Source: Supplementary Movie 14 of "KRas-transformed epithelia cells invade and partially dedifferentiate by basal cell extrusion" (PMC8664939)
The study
The authors use the transparent skin of zebrafish embryos as a model of a simple epithelium. They express the oncogene KRasV12 in scattered cells, using the krt4 promoter of the outer epidermal layer, and film what happens to these cells in the living, anaesthetised embryo.

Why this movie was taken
It belongs to the part of the study that examines EGFP-positive cells in relation to the blood circulation. EGFP-KRasV12 cells are green. Blood cells carry gata1:mCherry, which should be the magenta signal, although the frames have no colour key. It is a single panel of 42 frames, with no printed clock or scale bar. The figure legend says such movies were taken between 24 and 48 hours post-fertilization; the frame interval, exact body region and microscope are not given for this one. Many embryos in the study also had p53 knocked down or mutated; whether this one did is not stated.

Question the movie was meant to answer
Where are the green cells relative to the magenta blood cells, and how do both behave over time?

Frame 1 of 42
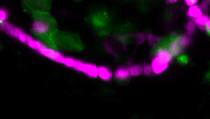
Primitive red blood cells are filling a narrow, curved vessel beside a scattered group of KRasV12-expressing cells. The gata1:mCherry reporter marks the erythroid cells, so their path outlines the lumen, while the endothelium and most neighbouring tissue are unlabelled. At this age the zebrafish heart already drives circulation, and erythrocytes deform to pass through small vessels in near single file. Here they form an almost continuous cord, broken by one short gap; whether they are flowing or packed and stalled cannot be told from one frame, since motion during acquisition would also smear them together.

The krt4 promoter normally drives expression in the outer epidermal layer, so EGFP-KRasV12 cells should begin as flat members of that sheet. Several broad, dim cells lie along one side of the vessel, apparently in contact with one another, while a small, bright, rounded cell or fragment sits near the bend. There, EGFP also overlaps a large mCherry-positive body, probably one or more clustered blood cells. The overlap might mean contact or a shared lumen, but skin lying above a vessel would look the same in projection. The movie tests whether transformed cells stay put, crawl along the vessel or travel with the blood.

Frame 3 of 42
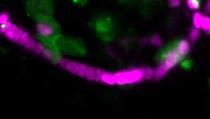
Red blood cells are circulating through this vessel rather than sitting packed in it. Their arrangement is different in every frame: the gap has closed, the large mCherry-positive group at the bend has gone, and a bright, elongated group now occupies the lowest part of the curve. The cells probably move too far between frames to be followed individually, so flow direction cannot be read and the elongated shapes may partly be motion smear.

The KRasV12 cells hold their places and outlines apart from a small shift shared by the whole field, so they are not being carried along. At the bend, the EGFP-positive cell stays while different blood cells occupy the lumen, making a lasting attachment to that group unlikely. Where mCherry is weak beside the broad cells, EGFP reaches across the vessel's path; this cell could lie over the vessel or protrude into it. One mCherry-positive body within that EGFP group also stays put, perhaps a trapped or engulfed blood cell, or one in tissue at another depth.

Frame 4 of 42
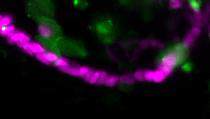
Blood keeps moving past the KRasV12 cells, and none of them visibly blocks the vessel. Red cells now form a beaded file beside the broad EGFP-positive cells, filling the stretch where mCherry was weak and EGFP seemed to cross. A fixed protrusion plugging the lumen is therefore unlikely; a thin cell edge over the vessel, or brief EGFP-positive material inside it, remains possible.

At the bend, the blood column has thinned under the upper part of the EGFP-positive cell, showing that its broad, dim body spans the vessel's path. Blood cells lie on both sides of it and overlap its lower part, so it probably lies over or along the wall, or only partly fills the lumen.

Faint mCherry traces an arch inside the curve. Its top has been present since frame 1 and changes far less than the blood in the vessel, so it could be slow blood in a fine side branch or weak background signal. The mCherry-positive body among the broad cells stays put, so it is not part of the main flow.

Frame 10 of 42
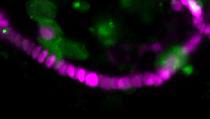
Circulation continues, and blood supply to each stretch of the vessel varies from frame to frame. Near the broad KRasV12 cells, red cells go from a dense column to a sparse file of narrow transverse bands. Heartbeat-driven flow and uneven spacing of cells could both cause this. The bands may be single erythrocytes, but cells moving during acquisition can be squeezed, stretched or recorded more than once, so they give neither cell counts nor speed.

The KRasV12 cells keep their places and general shapes. At the bend, mCherry within the EGFP-positive outline fades, returns as a discrete rounded body, then spreads into a column, so the lumen there stays open. Farther along the vessel, beyond the broad cells, a tiny EGFP-positive speck persists even when blood signal around it nearly vanishes; it is probably a fragment on or over the wall. Past the bend, red cells now fill a branch point and overlap another stationary EGFP-positive body. None of these EGFP-positive bodies is visibly carried away.

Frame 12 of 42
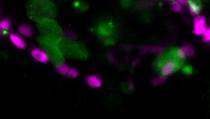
Red cells now pass along the main vessel as a sparse file of separate ovals, so far fewer occupy this stretch than in frame 10. The stretch just past the bend is nearly empty by frame 12. A dim, two-lobed cell or pair keeps its place in the bright-dim sequence as the file advances, which tentatively puts flow from the bend toward the broad KRasV12 cells. Slower flow between heartbeats or fewer arriving cells could explain the spacing.

The mCherry-positive body that sat among the broad cells through frame 10 now moves. Two such bodies lie there at frame 11, then both positions empty, leaving one cell nearer the vessel and a faint one on the group's far side. They are probably red cells in another small vessel crossing above or beneath the group, where one had been parked with no other visible traffic, rather than cells engulfed by the KRasV12 cells. Red cells have begun to move there just as the main file thins, which could mean a local change in pressure or one stuck cell coming free.

The KRasV12 cells keep their positions. One broad cell's tip reaches the vessel's path, yet blood still passes.

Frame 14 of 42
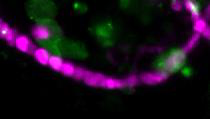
The vessel goes from sparse to full within two frames: blood cells are fewest at frame 13, then a nearly continuous column fills it from the branch point past the broad KRasV12 cells. The lumen had therefore stayed open, and uneven delivery of red cells or pulsatile flow probably explains the emptying. Individual cells cannot be matched across this refill, so the flow direction suggested earlier gains no support.

At the bend, mCherry inside the EGFP-positive outline changes from a compact patch to an elongated column continuous with blood on both sides. Red cells are passing along this cell's depth-projected position, though whether it lies outside the lumen or partly within it stays unresolved. The broad cells keep their places, and red cells fill the path where one tip reached the vessel.

A faint mCherry band crosses the broad group, followed by a bright rounded cell at its edge, supporting a second blood path above or beneath it. The small EGFP-positive fragments also stay put, so none is visibly carried off.

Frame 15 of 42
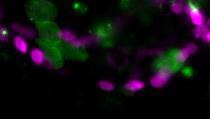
Red-cell traffic thins again within one frame, from a near-continuous column to separate ovals with a long gap beside the broad KRasV12 cells. Red cells lie on both sides of the gap and still crowd the branch point, so uneven, pulsatile delivery explains it better than a lasting block.

The emptied stretch shows one broad cell's tip reaching into the vessel's path. In frame 14 a red cell occupied that spot and looked paler, as if EGFP and mCherry signals added together. The tip therefore probably stayed put, lying above or below the lumen, though partial intrusion is still possible. The bend cell behaves similarly: mCherry clears from its middle but remains at both ends, and its EGFP outline barely changes.

The second blood path is now clearer. Elongated mCherry streaks lie on both sides of the broad group, one running toward the separate EGFP-positive cell, probably through a fine vessel crossing the group and perhaps joining the main one.

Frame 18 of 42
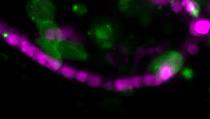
Red-cell traffic refills the main vessel in one frame, so the lumen beside the KRasV12 cells remains open. The stretch past the broad cells nearly empties at frame 16, carries a few separate ovals at frame 17, then holds a beaded column reaching the bend at frame 18. Uneven, pulsatile delivery still explains this best; direction remains unreadable.

The bend cell's EGFP runs unbroken across the vessel's path when mCherry is absent at frame 17, with red cells overlapping it before and after. It could lie at another depth, or sit inside the lumen and let red cells squeeze past. It is not firmly fixed: it shifts about an eighth of its length toward the broad group by frame 17 and returns part of the way by frame 18, leaving a narrow gap beside the small bright neighbour it had touched. The other EGFP-positive cells do not shift with it, so pulsing flow may be nudging a loosely held cell.

The second path gains support: red cells line up between the separate EGFP-positive cell and the broad group, then overlap the group itself. Faint mCherry also traces the inner arch down toward the main vessel, so a slow side branch there remains possible.

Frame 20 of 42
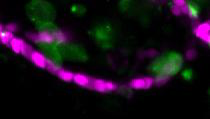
The second blood path now shows its course: a fine vessel probably runs from the separate EGFP-positive cell, across the broad KRasV12 group, and converges on the main vessel near the tiny EGFP-positive speck. At frame 19, red cells trace a shallow curve between these points and the separate cell turns pale where mCherry overlaps it; by frame 20 that overlap is gone and red cells lie across the broad group and beside the main vessel. The EGFP-positive outlines persist throughout, so blood is passing above or beneath these cells, not entering them.

Red cells in the main vessel pack densely at frame 19, then leave a short gap in the lowest part of the curve. Faint EGFP remains at the gap, perhaps a dim cell or fragment on the wall. At the bend, mCherry goes from a compact body to a weaker streak without displacing the KRasV12 cell. The speck shifts by about its own width away from the broad group, too little to show transport.

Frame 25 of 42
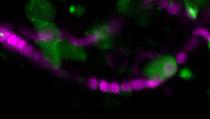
Red cells now reveal a longer course for the second vessel. At frame 23 they extend past the separate EGFP-positive cell toward the vessel above the branch point, and by frame 25 a faint file links that cell with the broad KRasV12 group. Near the speck, this file runs beside the main vessel with a dark gap between them at frames 22 and 23. The two probably form a loop of parallel channels, though the junctions are not resolved.

The main vessel stays well filled until frame 24, then thins beside the broad group in one frame, exposing the same EGFP-positive tip as before. The bend cell is slowly giving way: it creeps about one-sixth of its length along the curve toward the broad group, widening the gap to its small bright neighbour, while the other EGFP-positive cells do not follow. Red cells still pass it, as a bright streak and then as one pale, rounded body near the branch-point side. Creep along the vessel's course suggests that blood is pushing the cell, so it probably lies at least partly inside the lumen; slow crawling along the wall could look similar.

The faint inner arch hardly changes while blood elsewhere rearranges, so it is not a freely flowing branch; slow blood or weak background signal is possible.

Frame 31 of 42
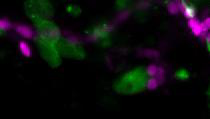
The KRasV12 cell at the bend breaks loose and is carried along the main vessel, so it is very probably inside the lumen. Through frame 29 it creeps on by about another sixth of its length while red cells squeeze past along its outer side. At frame 30 it slips a similar distance in one frame and narrows slightly, with a gap in the red cells ahead. By frame 31 it has jumped nearly two-thirds of its length toward the broad group and turned its long axis with the curve, while the other EGFP-positive cells stay put.

Three or four red cells collect behind it and the lumen ahead is empty, apart from one red cell beyond the broad group. This fits a large cell plugging a narrow vessel, with flow pushing from the bend, as tentatively inferred at frame 12. The gradual slip before the jump suggests a hold that weakened step by step, either adhesion or a tight fit at the bend.

Red cells remain in the second vessel and near the branch point. The second vessel was already well filled in the frames before release, so this alone does not show blood being diverted. Because earlier gaps refilled, one frame cannot establish a lasting block.

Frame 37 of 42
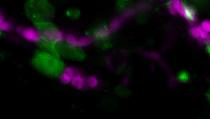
The KRasV12 cell travels down the main vessel with the blood, acting as a slow, moving plug. It goes from just past the bend to the broad EGFP-positive group in six frames, with two advances of about a cell length each (frames 32–33 and 36–37) separated by smaller steps. It is nearly twice as wide as the usual red-cell column, its axis turns with the curve and its tapered leading end becomes blunter, as expected of a cell confined in a narrow lumen. Pressure from upstream probably pushes it against wall friction; the jerky advance could reflect pulsatile flow or brief snagging.

A few red cells stay queued behind it, partly side by side, and none overtakes. The last one ahead moves beyond the group and is gone by frame 33, confirming flow away from the bend. The queue barely grows and the stretch behind it empties, so few new red cells enter this vessel. The branch point stays crowded and the second vessel alternates between full and nearly empty, no fuller than just before release. It remains open to blood as a possible bypass, but no extra flow into it is seen.

By frame 37 the cell overlaps the broad cell's tip, which does not visibly stop it. The remaining EGFP-positive cells stay put.

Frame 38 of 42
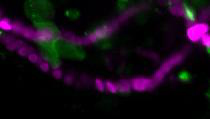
The KRasV12 cell has cleared the main vessel and blood flow has resumed behind it. Within one frame the cell disappears from beside the broad EGFP-positive group, and red cells run from the bend past that group in a streak, then a file of separate cells. Its plugging was therefore temporary and reversible. The cell most likely slipped free and was swept downstream out of view, which needs a larger jump than any earlier step. Its exit was not captured, so a move out of focus or break-up cannot be excluded. Upstream pressure overcoming wall friction, or a wider lumen ahead, could explain the sudden release.

At the bend, red cells now pass with no broad EGFP-positive body overlapping them, which supports that cell having sat inside the lumen. The broad cell's tip is exposed again in its old place, so it was neither dragged off nor an anchor for the plug. The second vessel still carries red cells, so both channels are now perfused.

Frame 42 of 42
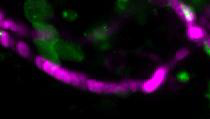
Flow through the main vessel stays restored after the plug's exit, so the KRasV12 cell left no visible lasting obstruction. Red cells occupy the vessel in every frame, sometimes as separate ovals and sometimes as dense columns, including a bright elongated group at the bend in frame 42. No EGFP-positive body returns there, so the lost cell was probably carried downstream rather than briefly out of focus, though its fate is unseen.

The second vessel empties by steps: it holds a long file at frame 40, one rounded cell over the broad group and one just beyond it at frame 41, and almost nothing near the separate EGFP-positive cell by frame 42. Its thinning may reflect pulsatile delivery, as it also emptied before release, or blood shifting back to the main channel.

The other EGFP-positive cells stay put as blood passes. The separate cell is clearly dimmer than early in the movie while its neighbours hold most of their brightness; it may be leaving the focal plane or losing EGFP. The movie therefore shows a transformed cell already lodged, then creeping and travelling in the circulation, but not how it entered.

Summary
The heart drives gata1:mCherry red cells through a narrow curved vessel and a fine second channel, past EGFP-KRasV12 cells. Frame intervals are unknown, so times are frame numbers. Through about frame 11, one broad EGFP-positive cell stayed at the bend while red cells passed it. It then shifted slightly back and forth and crept along the curve, by about half its length up to frame 29. At frames 30–31 it broke loose, jumping nearly two-thirds of its length in one frame, with red cells queued behind it and a mostly empty lumen ahead. By frame 37 it had travelled in jerky steps to the broad EGFP-positive group, turning with the vessel's curve and never overtaken. That makes an intraluminal position very probable: the cell, nearly twice as wide as the red-cell column, acts as a plug, probably driven by upstream pressure against wall friction. At frame 38 the cell was gone and flow had resumed, continuing to frame 42. The second channel held one parked red cell until frame 10, carried blood intermittently from frame 11, and was well filled before the plug formed. The other EGFP-positive cells stayed put.

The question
The movie answers this partly. It clearly shows one EGFP-positive cell sharing a vessel's path with red cells: it is held at the bend and slowly slips while blood passes (frames 1–29), breaks loose and moves along the vessel with red cells behind it (30–37), and disappears as flow returns (38–42). Frames 30–38 are the strongest evidence that it was inside the lumen and carried by blood. The broad group and separate cell overlap the second channel without moving, so they probably lie above or beneath it; projection leaves their depth unresolved. The movie does not show how the cell entered, how it lodged, its exit or fate, or whether it was alive. EGFP alone does not prove epithelial identity.

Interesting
1. The bend cell let red cells past for many frames and crept forward before it became a moving plug. It may have held to one wall by adhesions that failed one by one, or been wedged where the lumen was wider and squeezed forward by pulses. In microfluidic capillaries, cancer cells advance less steadily at low pressure, as some switch from a droplet-like to an adhesive state (PMC9072532). Confidence is moderate for partial occlusion and creep, low for adhesion. Fast volumetric imaging with a labelled endothelium, plus adhesion blockade, could separate these.

2. The second channel began carrying blood at frame 11, while the main file was thinning, and still filled intermittently while the main vessel was plugged. It was no fuller than just before, so it could serve as a bypass but diversion is not shown. In the zebrafish trunk, each red cell in a fine vessel raises its resistance and alters the share of flow entering it (PMC5747476); a larger cell should do so more strongly. Confidence is moderate for an open parallel path, low for diversion. Red-cell velocities in both channels before, during and after plugging would test it, as would laser occlusion of one channel.

3. Another EGFP-positive body stays at the branch point, repeatedly overlapping crowded red cells. It could be a second lodged cell, a cell outside the wall, or a macrophage carrying EGFP debris. Confidence is low. Endothelial, macrophage and death markers with optical sectioning would distinguish these.

